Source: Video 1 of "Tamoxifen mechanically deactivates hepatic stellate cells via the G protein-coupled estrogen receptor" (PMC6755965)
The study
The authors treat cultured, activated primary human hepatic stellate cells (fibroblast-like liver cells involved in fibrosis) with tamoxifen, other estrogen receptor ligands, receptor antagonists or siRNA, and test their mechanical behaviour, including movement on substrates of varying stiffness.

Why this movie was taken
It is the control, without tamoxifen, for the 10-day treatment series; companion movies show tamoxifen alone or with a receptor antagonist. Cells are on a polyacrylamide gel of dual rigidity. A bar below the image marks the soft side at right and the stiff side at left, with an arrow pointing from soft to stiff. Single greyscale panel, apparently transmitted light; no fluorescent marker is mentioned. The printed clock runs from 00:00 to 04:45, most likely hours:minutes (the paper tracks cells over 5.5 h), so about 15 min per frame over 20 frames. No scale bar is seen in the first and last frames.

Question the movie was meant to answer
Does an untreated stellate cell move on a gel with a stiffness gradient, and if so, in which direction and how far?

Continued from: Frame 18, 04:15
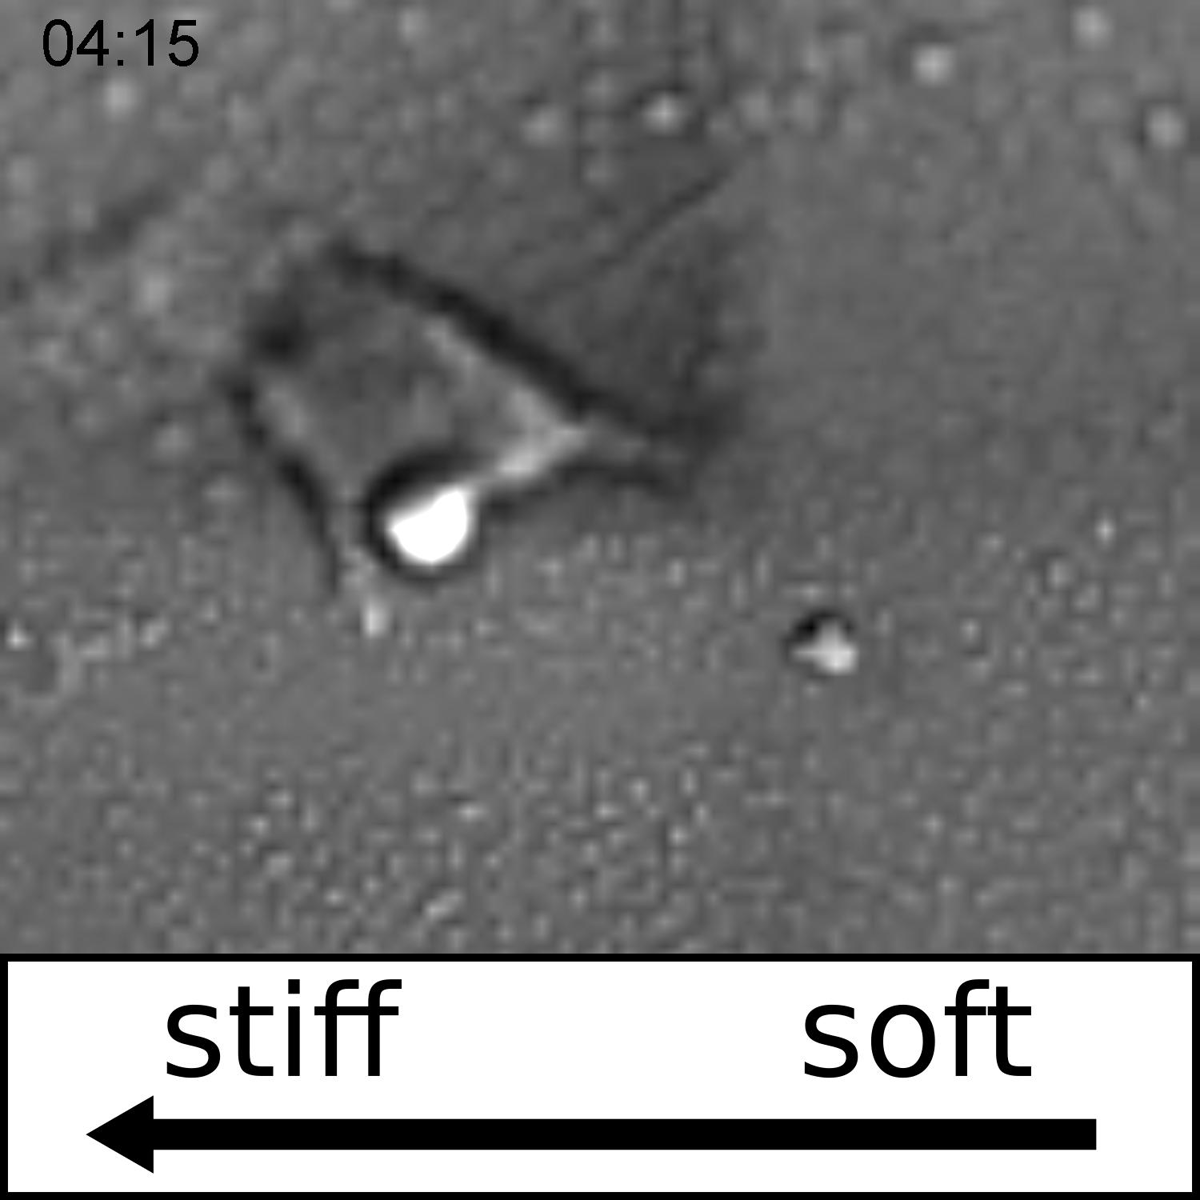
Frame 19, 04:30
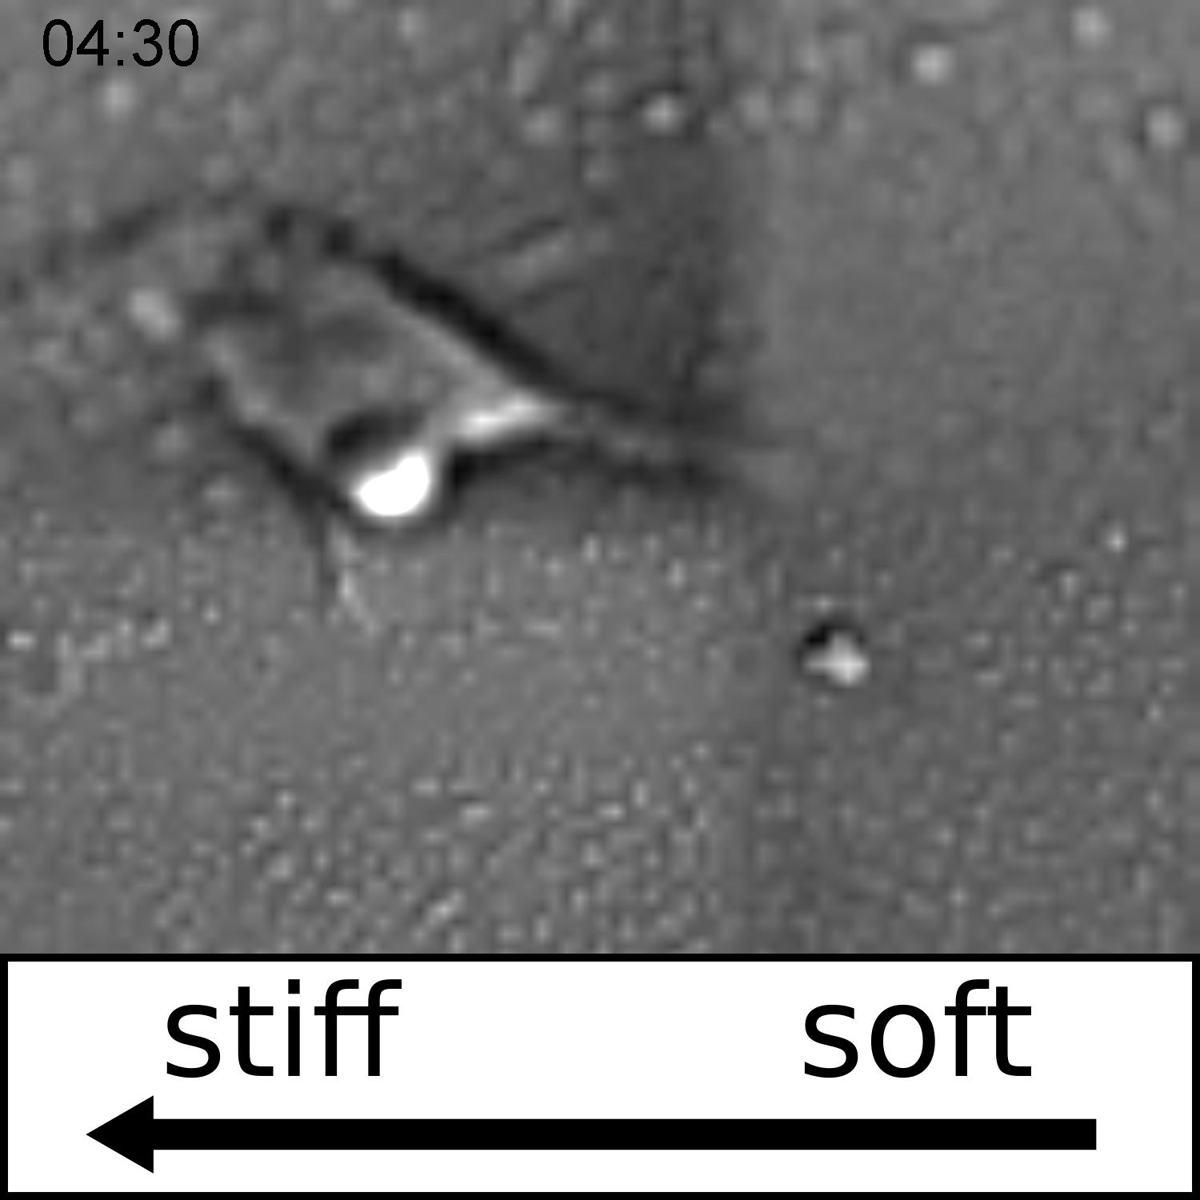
The stellate cell is now translocating as a unit: its front, rear apex and refractile body all move stiffward by a similar amount. Because the triangular shape is largely kept, protrusion and rear release are probably better matched than in earlier steps, although roughly equal movement across the gradient makes the path diagonal. The advancing front is fainter, as expected of a thin lamella, so its exact limit is uncertain.

Thin strands remain behind the soft-side apex and lengthen as it retracts, resembling retraction fibres still held by residual adhesions. The pointed corner beyond the refractile body also narrows into thin strands as the cell leaves, so the adhesion I suggested there is now trailing rather than guiding the front.

The refractile body's forward ride supports attachment to the cell but not continuing rearward flow. The gel particle shifts softward, against the cell's movement, but grains across the soft side, far from the cell, shift with it by the same amount. That is image movement rather than local gel recoil, so these frames give no sign of traction release in the gel, and the cell's real stiffward step is, if anything, slightly larger than it looks.

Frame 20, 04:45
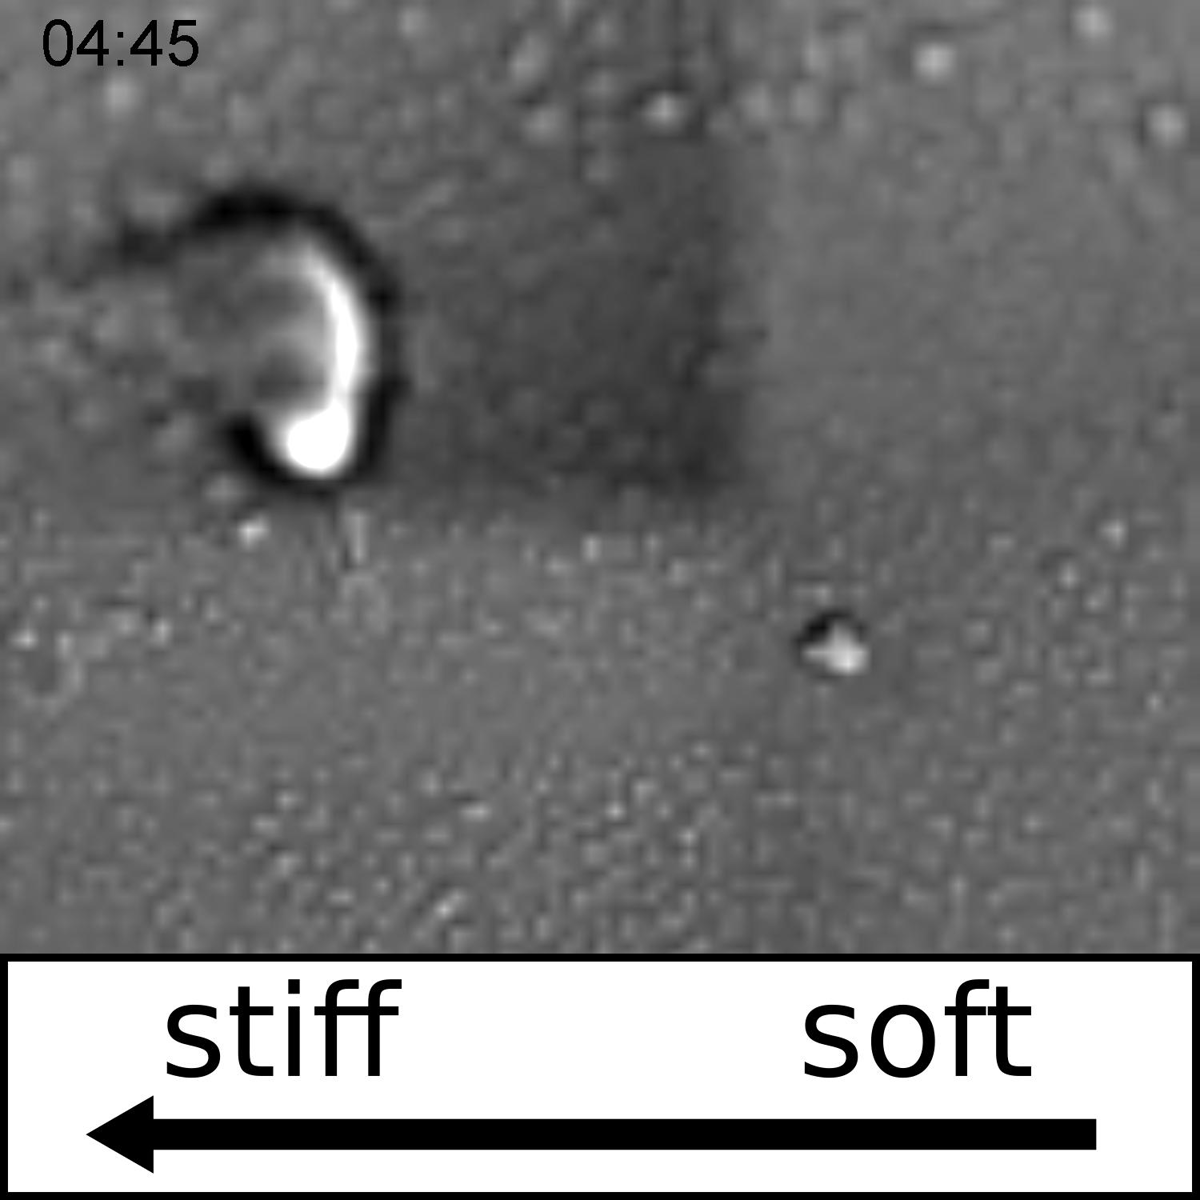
The stellate cell abruptly releases its rear, and the stretched soft-side apex snaps stiffward into a smooth, rounded back. The apex moves about twice as far as the refractile body, while the gel particle shifts only slightly across the gradient, so the front-rear matching I inferred at 04:30 was brief. The strands behind the apex are no longer visible, suggesting that their last adhesions gave way under myosin II tension. Stubs at the former corner remain on the gel, probably membrane residue.

The thick, bright rear rim, now continuous with the refractile body, probably holds recoiled cytoplasm and contracted cortex. That body may therefore be part of the cell rather than attached material. The front is too faint to show a clear gain, so partial rounding is an alternative to continued migration.

Overall, this untreated cell has moved its body stiffward through repeated protrusion and rear release, as expected for durotaxis. One cell cannot exclude ordinary persistence, and without a scale bar its distance stays unknown.

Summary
A stellate cell crawls by protruding actin at its front, anchoring through integrins and pulling its rear free with myosin II; stiffer gel should favour anchorage. These molecules are unlabelled here, but durotaxis of the related pancreatic stellate cells needs focal adhesion kinase and myosin II (PMC5451433). From 00:00 to about 01:15, this untreated cell lay mostly across the gradient, partly outside the field, and extended its free end with only a slight stiffward bias while its body pivoted softward. From 01:00 to 02:00 its outline was forked, by a second rear arm or a touching neighbour, and by 01:45 it had spread a thin lamella. The fork was gone by 02:15, and by 02:30 the cell had polarised, with a broad front stiffward and a tapered tail softward. Rear retraction led the body's movement until 03:30, while the front advanced in smaller steps from about 02:45. By 04:00 protrusion had overtaken the rear, forming a two-pronged front that widened by 04:15. The cell shifted diagonally as a unit at 04:30, then by 04:45 its rear recoiled into a smooth, rounded back.

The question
Yes, this untreated cell moved toward the stiff side. The movie answers direction clearly, but distance and cause only partly. Comparing 03:00 with 04:45, the body moves stiffward by roughly 30% of the field width in 1 h 45 min, while the gel shifts about 1% the other way, so drift is excluded. Including the earlier turn, the displacement is perhaps 40%, but the cell is partly outside the field at first, so that figure is rough, and 04:45 may also include rounding. There is no scale bar. The study's summary video plots one control track ending about 75 µm stiffward, but does not say whether it is this cell. In the companion movies, the 10-day tamoxifen cell ends within about 4% of the field width of its start, with no stiffward gain, whereas a 72-hour control cell moves stiffward by about a quarter of its field. That favours durotaxis, but these are single cells without a uniform-gel comparison, so ordinary persistence is not excluded. Pancreatic stellate cells on uniform gels showed no directed movement (PMC5451433).

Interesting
First, the cell spread for about two hours before its rear withdrew and stiffward movement began, just after the fork disappeared. Release of a rear arm, or loss of a neighbour, might have set its polarity, rather than stiff-side protrusion. Rear-first starts are known in Dictyostelium moving away from a repellent (PMC5863766). I am moderately sure of the order, but not the cause. A wider field would show whether a neighbour was there; imaging paxillin and actin with traction force microscopy, with and without partial myosin II inhibition, would test the rest.

Second, the refractile body stayed at the cell margin from 03:00, rode with it at 04:30 and joined the bright rear rim at 04:45. It could be a bleb, captured debris or another rounded cell. In the 72-hour control movie a round, refractile cell spreads within about 30-45 minutes, whereas this body never visibly spreads in 1 h 45 min, which argues against a healthy newly settled cell. Attachment is likely; its identity is uncertain. Membrane and nuclear dyes in confocal stacks would distinguish these.

Third, the retracting rear left thin strands, and small stubs stayed on the gel at 04:45. These could be membrane and integrin residues from incomplete adhesion release; elsewhere retraction fibres carry vesicles called migrasomes that detach after the cell leaves (PMC5674152). I have low to moderate confidence. Live integrin and membrane labels, or staining the track afterwards, would show whether material stays behind.

